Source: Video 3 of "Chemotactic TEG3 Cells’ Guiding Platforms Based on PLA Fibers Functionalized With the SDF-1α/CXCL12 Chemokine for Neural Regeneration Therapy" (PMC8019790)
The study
The authors make electrospun nanofibers of poly(l/dl-lactic acid) (PLA), some carrying the chemokine SDF-1α/CXCL12, and study the attachment, shape and movement of TEG3 cells, an immortalized rat olfactory ensheathing cell line, on them. Coverslips or dishes are coated with permissive laminin or with inhibitory chondroitin sulfate proteoglycan (CSPG).

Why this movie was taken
It is live imaging of TEG3 cells with a 950 nm diameter fiber over a CSPG coating. The view is a single greyscale transmitted-light panel, apparently phase contrast, with no fluorescent marker; the long horizontal dark line is taken to be the fiber. The caption does not say whether this fiber carries SDF-1α. The methods give a 20X objective and one frame every 8 min for 25 h, but whether this 88-frame file keeps that interval is unknown. No clock or scale bar is visible.

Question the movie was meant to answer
How does a TEG3 cell behave over time when a nanofiber is present on a CSPG-coated surface?

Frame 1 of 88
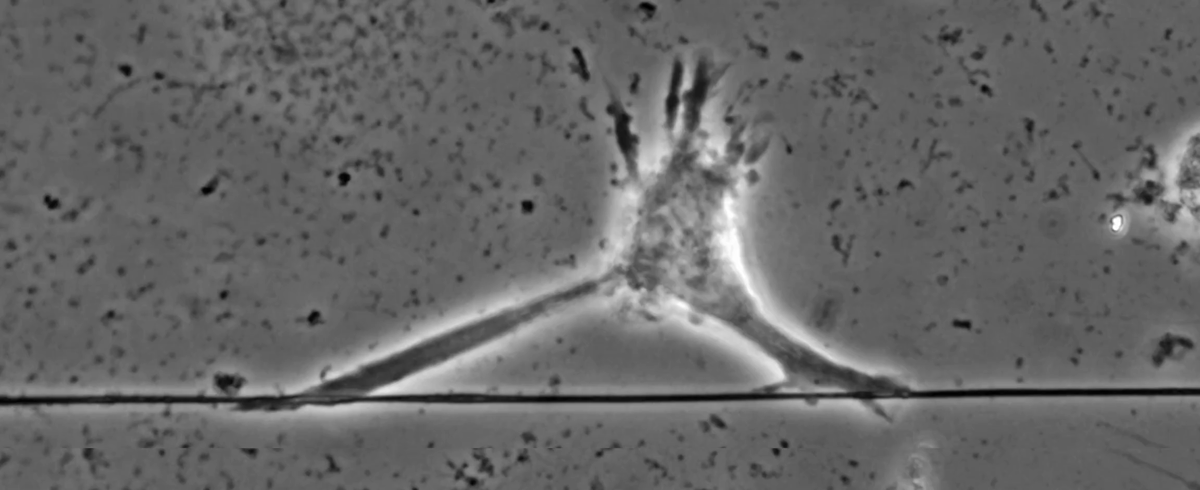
Olfactory ensheathing cells are migratory glia that normally escort olfactory axons, and TEG3 is an immortalized rat line of them. Such a cell crawls by pushing out actin-driven protrusions, gripping the surface through integrin adhesions, then pulling its body forward with actomyosin and releasing its rear. CSPG, abundant in glial scars, is known from other work to weaken adhesion and spreading, partly by limiting integrin signalling. The PLA fiber offers an alternative foothold, a narrow track that may guide the cell. The movie asks which surface the cell favours and whether it moves along the fiber.

At the start the cell is already engaged with both surfaces. Its thick, granular body sits on the CSPG, but two stout processes reach the fiber and their ends flatten along it in opposite directions. One process also sends a short spike across the fiber onto the coating. On the side away from the fiber, the cell ends in several narrow, dark fingers, probably remaining adhesions or retracting tails, although one frame cannot exclude protrusions. The taut, inward-curving edges between these anchor points suggest a contractile cell pulled between fiber and coating. Direction of travel, and any SDF-1α contribution, cannot be judged yet.

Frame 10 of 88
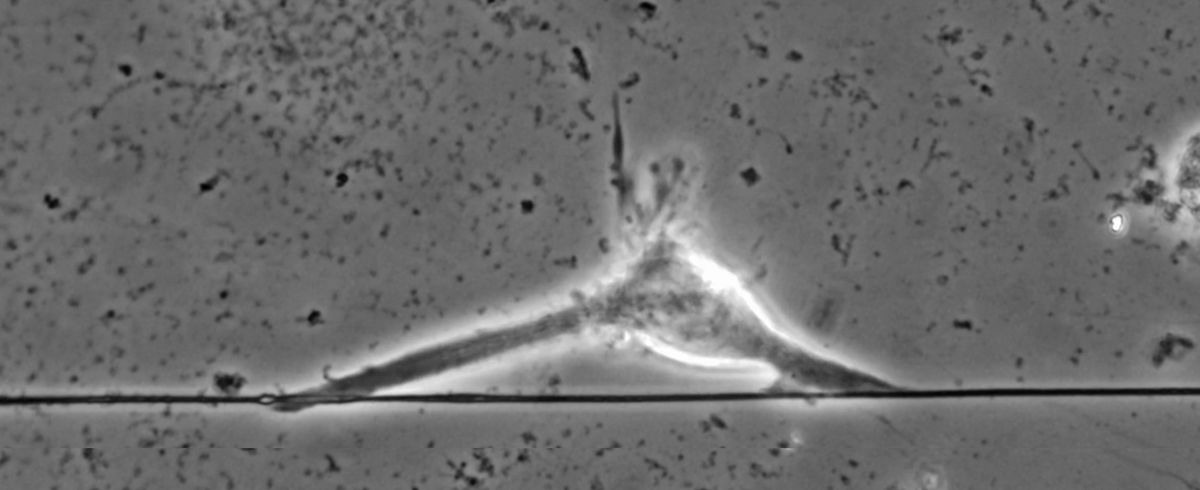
The cell is hauling itself off the CSPG coating toward the fiber, first by slow pulling and then by abrupt release of its rear. Until frame 9 its body creeps fiberward while the outer ends of the far-side fingers stay nearly fixed. The fingers therefore become longer and thinner, as expected of anchored tails under load. By frame 10 most have let go and shrunk to a soft, rounded stump; one thin tail still holds, and the body has lurched closer to the fiber. This supports reading the fingers as trailing adhesions.

Actomyosin tension probably built up until the weaker coating adhesions failed, with elastic recoil adding to the jump, though regulated adhesion disassembly could also contribute. The processes on the fiber keep their grip, with only slight retreat of their tips. The protrusion across the fiber is more persistent than a flicker: it fans over the coating at frame 4, splits, then reaches out again as a long, thin spike by frame 8. It thins at frame 9, and at frame 10 only a faint strand, no longer visibly joined to the cell, remains on the coating, probably a retraction fiber. That probe too gained no lasting hold. This favours firmer anchorage on the fiber, but the cell has not yet travelled along it.

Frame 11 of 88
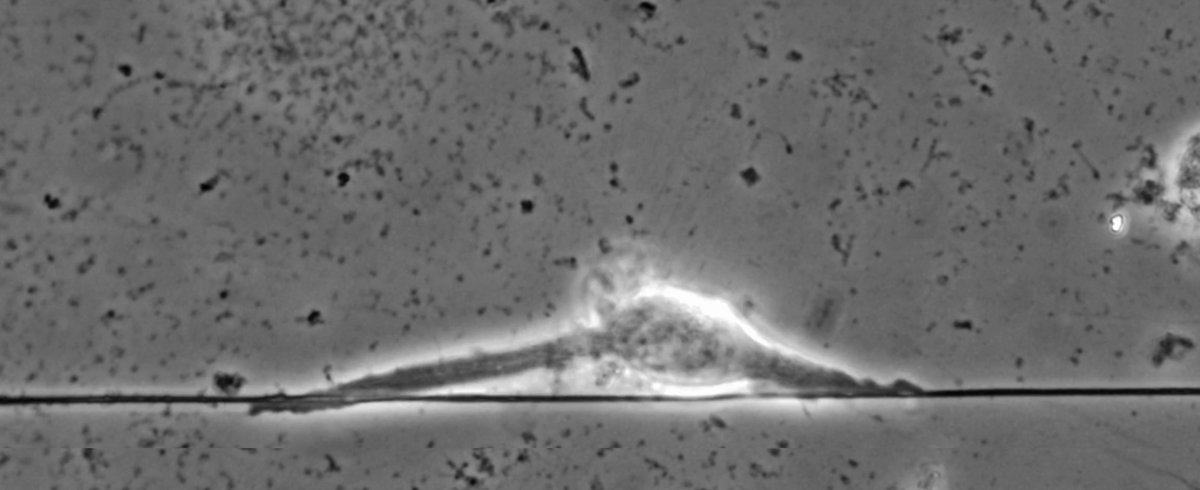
The cell has now lost its last long anchor on the CSPG coating, and the balance of forces has swung to the fiber. The remaining thin tail let go within this single interval, and the body dropped toward the fiber, turning from a triangle pulled three ways into a low spindle stretched between its two fiber-bound ends. So quick a change after slow creep fits the release of stored tension, with actomyosin contraction probably drawing in the slack. The old rear survives only as a soft, ruffled remnant of membrane, probably being resorbed. Small dark specks lie along the tail's former path, but they could be debris rather than fragments left behind.

Both fiber-bound tips moved slightly outward, in opposite directions, so the cell is elongating along the fiber without yet choosing a direction. Most of its body still lies beside the fiber, with a narrow gap between them.

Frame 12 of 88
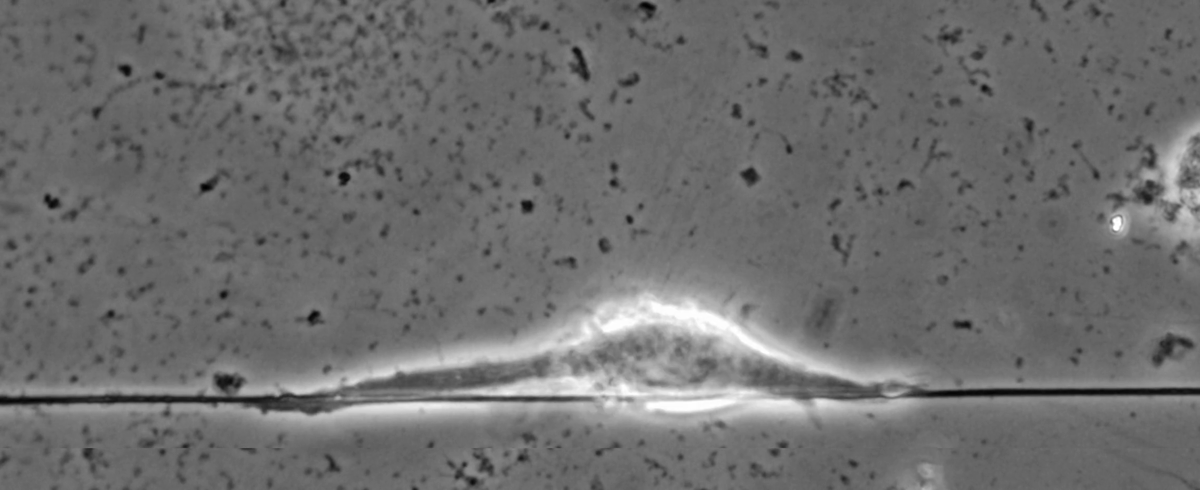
The cell is now closing the gap to the fiber, so its body as well as its two ends is coming into contact with the track. The body settles fiberward again, and its underside reaches the fiber along much of its length. A small ruffled patch of membrane, which sat in the gap one frame ago, now touches and overlaps the fiber, probably a protrusion making a new contact. The fiber fades beneath the body, but the phase halo there prevents judging whether the cell lies over it or wraps it.

The soft remnant of the old rear has almost vanished into a low rim on the body's outer edge, supporting resorption rather than shedding. With the long rear anchors gone, tension between the fiber-bound ends probably straightens the cell and draws the body in, while new adhesion may help. Both tips hold nearly still, and a gap persists beside the longer process. The cell is therefore aligning with the fiber, not yet migrating along it.

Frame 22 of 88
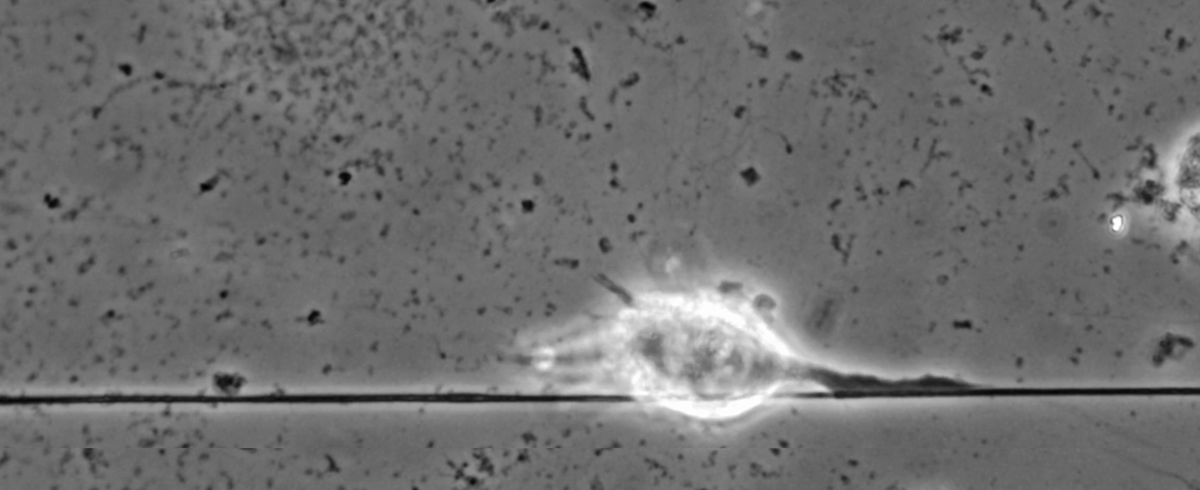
The cell has broken its two-way symmetry: one fiber-bound end is now a leading process, while the opposite end has become a tail and let go. Until frame 20 the leading tip crept outward along the fiber and its process darkened and lengthened, while the longer process held, then began slipping inward. By frame 22 that process had come off the fiber and collapsed into blurred, bright strands beside a rounder body, probably lifted partly off the surface. Slow loading followed by sudden release resembles the earlier loss of the coating anchors, so actomyosin tension probably overcame this adhesion too; rounding fits the loss of opposing pull. The body bulges across the fiber and has shifted modestly toward the leading process.

Meanwhile, short fingers and ruffles sprouted from the coating-facing edge at two sites and kept changing shape without spreading. They are probably probes that fail to build lasting adhesions on CSPG. Directed travel may be starting, but one recoil does not prove it.

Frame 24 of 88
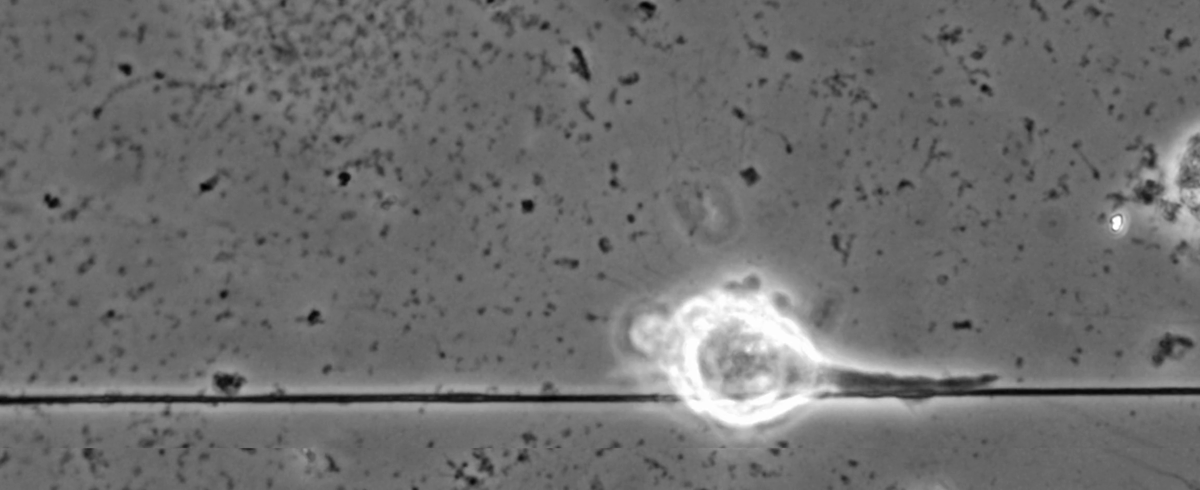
The cell is drawing its freed rear into the body and shifting toward its one remaining long process, so retraction now moves the whole cell a short way along the fiber. The collapsed strands shorten, then give way to a rounded knob on the rear, while the body becomes more compact and spherical. Recovered tail membrane, cortical contraction or blebbing could each produce that knob.

The leading process gains a little length at first, then its tip holds, blunter and slightly apart from the fiber. Grip along its shaft probably lets actomyosin pull the body forward, since this modest shift comes mainly from rear shortening rather than front growth. On the coating side, the longest finger shrinks away and only small knobs persist, again without a lasting hold on CSPG.

The bright halo fits a taller, weakly spread cell. Lost rear adhesion explains this best, but rounding before division cannot yet be excluded.

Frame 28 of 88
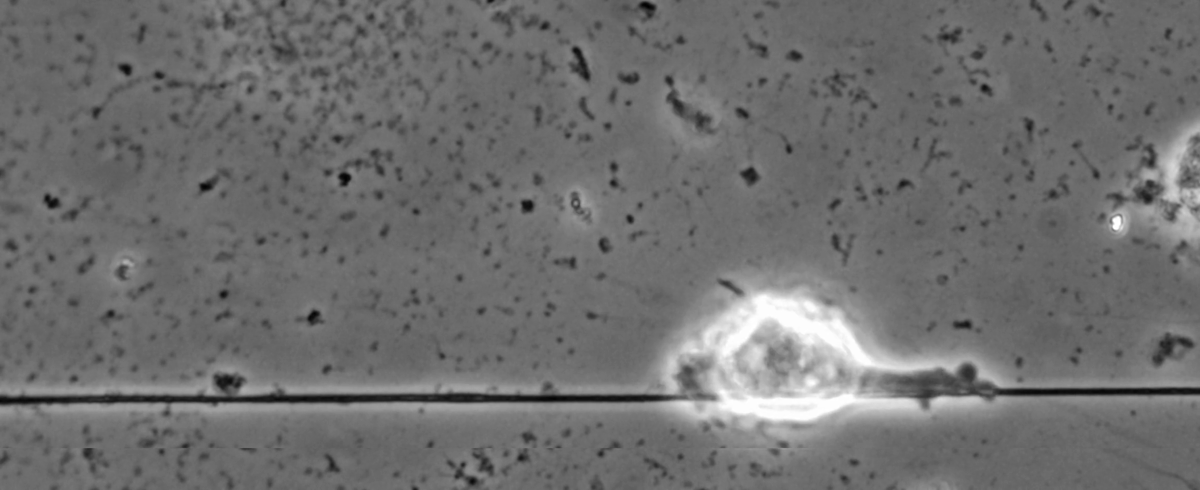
The cell is pulling its body up behind a nearly stationary front while rebuilding contact with the fiber at its rear. The body shifts modestly toward the leading process and the exposed shaft shortens, yet the tip gains almost no ground. This fits a gripping process that actomyosin shortens, rather than fresh extension. The tip, which stood slightly off the fiber, settles back onto it, and a short spike crosses to the coating before shrinking to a nub. By frame 28 the end is thicker and knobbed, probably probing or taking in displaced cytoplasm.

At the rear, the old knob merges into the body. A small protrusion then appears beside the fiber, becomes a dark round lobe by frame 27 and an irregular ruffle by frame 28. It may begin as a bleb and become an adhesive protrusion, though its grip is untested.

The body changes from near-spherical to a lower dome elongated along the fiber. This weakens the case for rounding before division and suggests partial respreading, although the strong halo shows it is still tall.

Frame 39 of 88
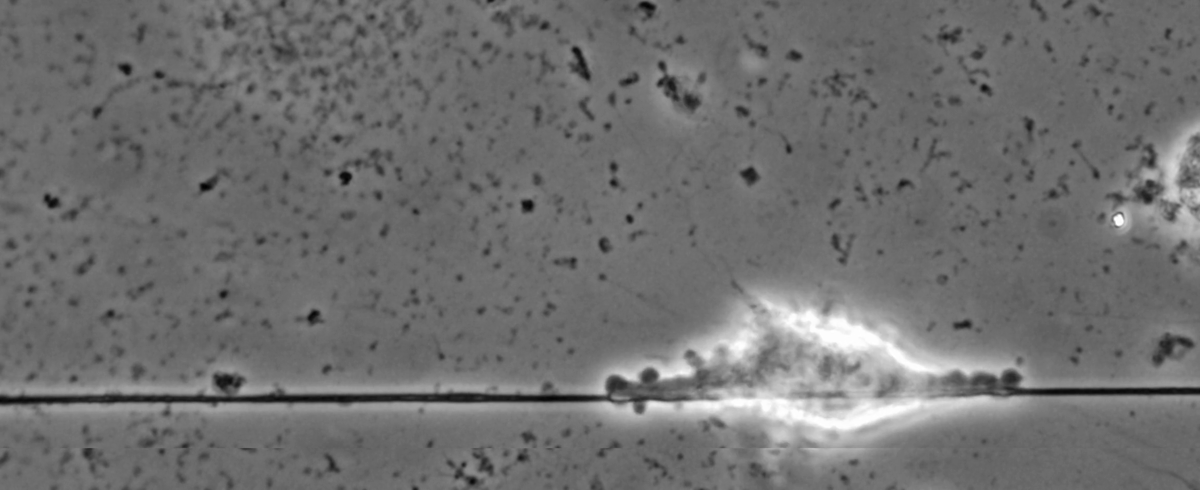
The cell is respreading along the fiber in both directions, restoring the two-ended shape it lost when its tail released. The rear lobe proves to be a working protrusion: it advances fairly steadily outward and becomes a tapered process hugging the fiber. The opposite tip wavers and gains about half as much. Tip growth and body movement do not agree, however. The body keeps sliding toward its former front, fastest up to about frame 36 and then slowing, and covers roughly as much ground as that tip does. The cell can therefore grow fastest at its old rear while its bulk still follows the old direction, probably because the established front process still pulls.

The body lowers into a spindle, and the fiber line becomes visible through it, as expected of a thinner, better-attached cell. Respreading without division makes mitotic rounding unlikely. Round knobs repeatedly appear and change along both processes. They are probably blebs, with actin polymerization and new adhesions perhaps securing the advance, but phase contrast cannot show either.

On CSPG, the coating-side finger becomes a ruffled, branched protrusion, then shrinks to a thin strand by frame 39, probably a retraction fiber. That probe again fails to spread, whereas contact with the fiber lengthens.

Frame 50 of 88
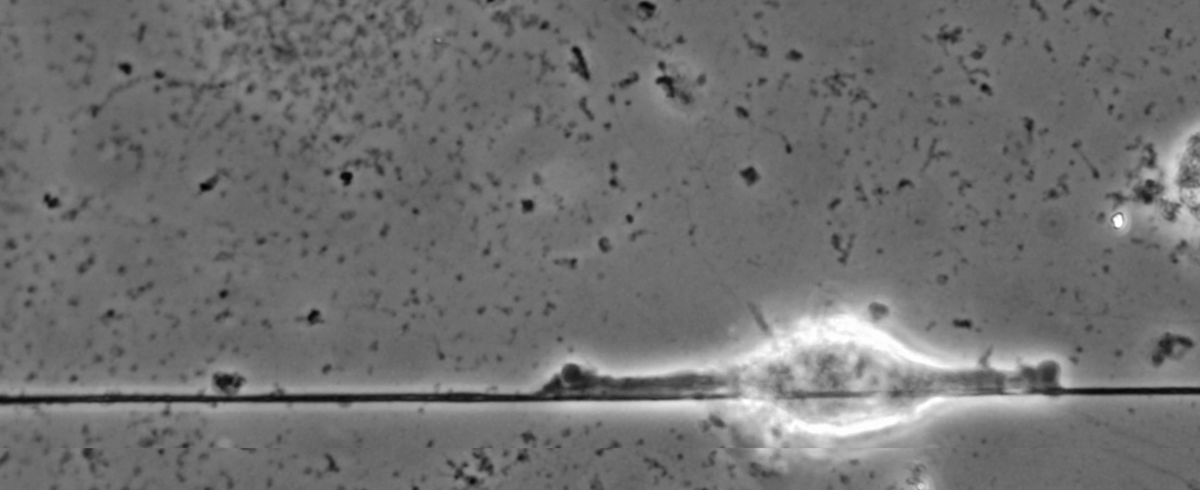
The cell is elongating along the fiber at both ends, and its body stays almost in place, so this is two-way spreading rather than migration. The longer process advances further, in uneven steps, and the opposite tip adds a smaller gain, mostly after frame 43. With both ends gripping, their pulls probably roughly cancel.

Both processes also mature. Round knobs, some pale and vesicle-like, appear and vanish near the tips within a few frames, while the shafts behind become longer and smoother. Such rapid turnover fits blebbing, though fluid-filled vacuoles are possible. Longitudinal actin and microtubules probably stiffen the shafts, approaching the bipolar spindle common in cultured olfactory ensheathing cells.

The body gathers into a compact central bulge as its sloping, ruffled flank on the coating side draws in. There, the thin thread and its short stub persist, probably as a weak tether, and a new small finger rounds into a knob without spreading. Growth therefore still follows the fiber, not the CSPG.

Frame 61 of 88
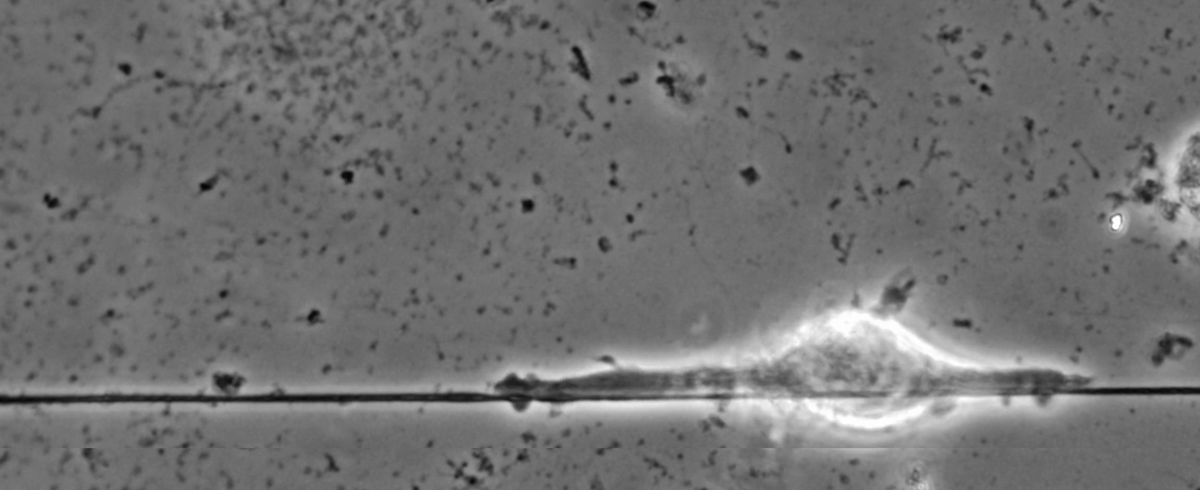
The cell keeps stretching along the fiber at both ends: the shorter process gains most of its ground early, while the longer one stays nearly stalled until about frame 57, then advances. The body drifts slightly toward the shorter process, mostly before frame 58, and nearly keeps pace with that tip. The shorter process therefore moves outward with the body more than it lengthens, and most of the true lengthening is in the longer one. This suggests that the shorter process pulls a little harder, or that the body is better coupled to it. The body's broad flanks draw in, probably feeding cytoplasm and membrane into the processes. Both tips switch repeatedly between rounded knobs and flatter tapers, as if blebbing alternates with actin-driven extension, though phase contrast cannot separate them.

The cell still tests the coating. Fingers beside the body branch, swell into dark round lobes by frame 59 and shrink again. A probe from the opposite flank vanishes by frame 57, and a side branch on the longer process briefly reaches out, then shortens to a nub. None spreads, consistent with poor adhesion on CSPG.

The old thin thread shortens and disappears by frame 59 without any visible lurch of the body, so by then it probably carried little tension.

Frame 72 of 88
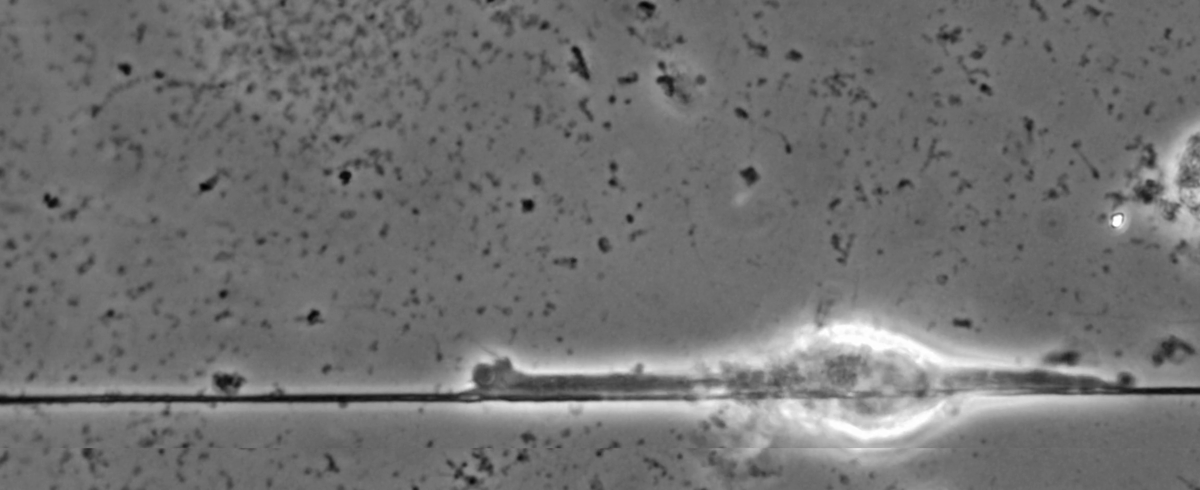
The cell is bringing its bulky body more squarely over the fiber as it gives up its hold on the CSPG coating. The branched lobe beside the body swells by frame 63, then thins into narrow fingers, briefly thickens at frame 68, and is nearly gone by frame 71. Between frames 68 and 72 the body settles step by step across the fiber, so it bulges more evenly on both sides. The settling begins as the fingers thin, before the last one is lost. This timing suggests that the fingers were weak tethers resisting tension along the fiber, although active reshaping could give the same shift.

Both processes lengthen, and the shorter one now gains more. It advances in small steps from about frame 64 and keeps going to frame 72. The longer one gains mainly early, then wavers around a blunt, ruffled or knobbed tip that reaches out at frame 71 and falls back. The body barely moves lengthwise, so over this interval the cell spreads both ways rather than migrates. Side protrusions continue: one on the longer process swells and shrinks to a nub, another appears near the shorter tip, and a faint ruffle persists on the opposite flank. None has spread over the coating.

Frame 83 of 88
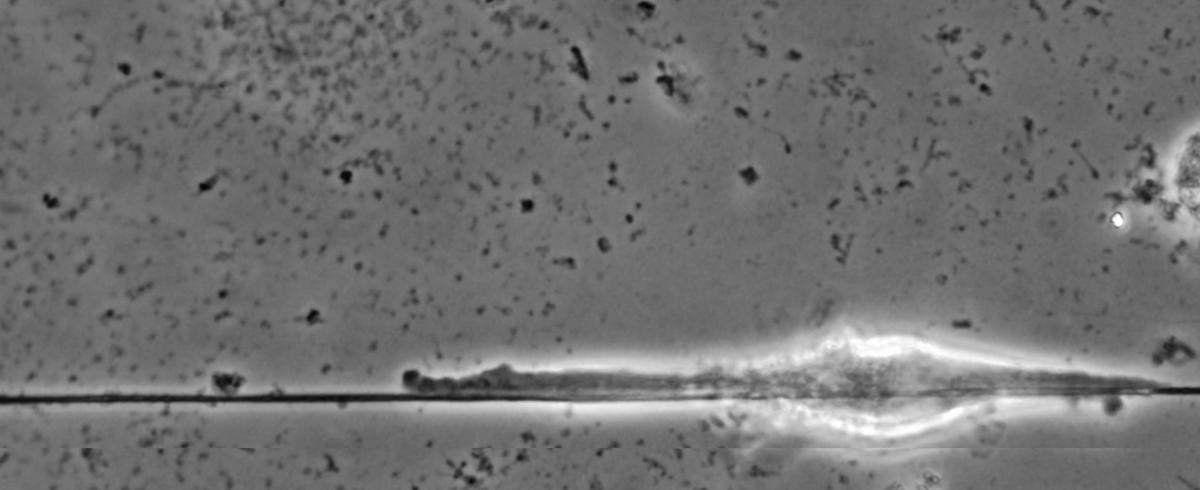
The cell is still elongating along the fiber at both ends, and its body is now flattening to join that stretch. The longer process, nearly stalled before, resumes a stepwise advance, with its clearest gains around frame 77 and again from frame 81 to 83. Its tip alternates between thin tapers and smooth, dark round knobs, as if blebs and actin-driven extensions take turns before new adhesion secures the gain. The shorter process gains about half as much and ends as a smooth taper.

The compact dome becomes a lower spindle, sloping gradually into the shorter process. Opposing pulls from the two gripping ends probably draw cytoplasm outward, while body adhesion may also be increasing. After a near standstill, the body drifts again toward the shorter process, by most of the distance that tip gains. The cell is thus still lengthening far more than it travels, but its slow travel keeps one direction.

Near the shorter tip, side protrusions fade and reappear, fan onto both sides of the fiber at frame 81, then shrink mostly to a nub. Their failure to spread again fits weak support from the CSPG coating, whereas growth along the fiber persists.

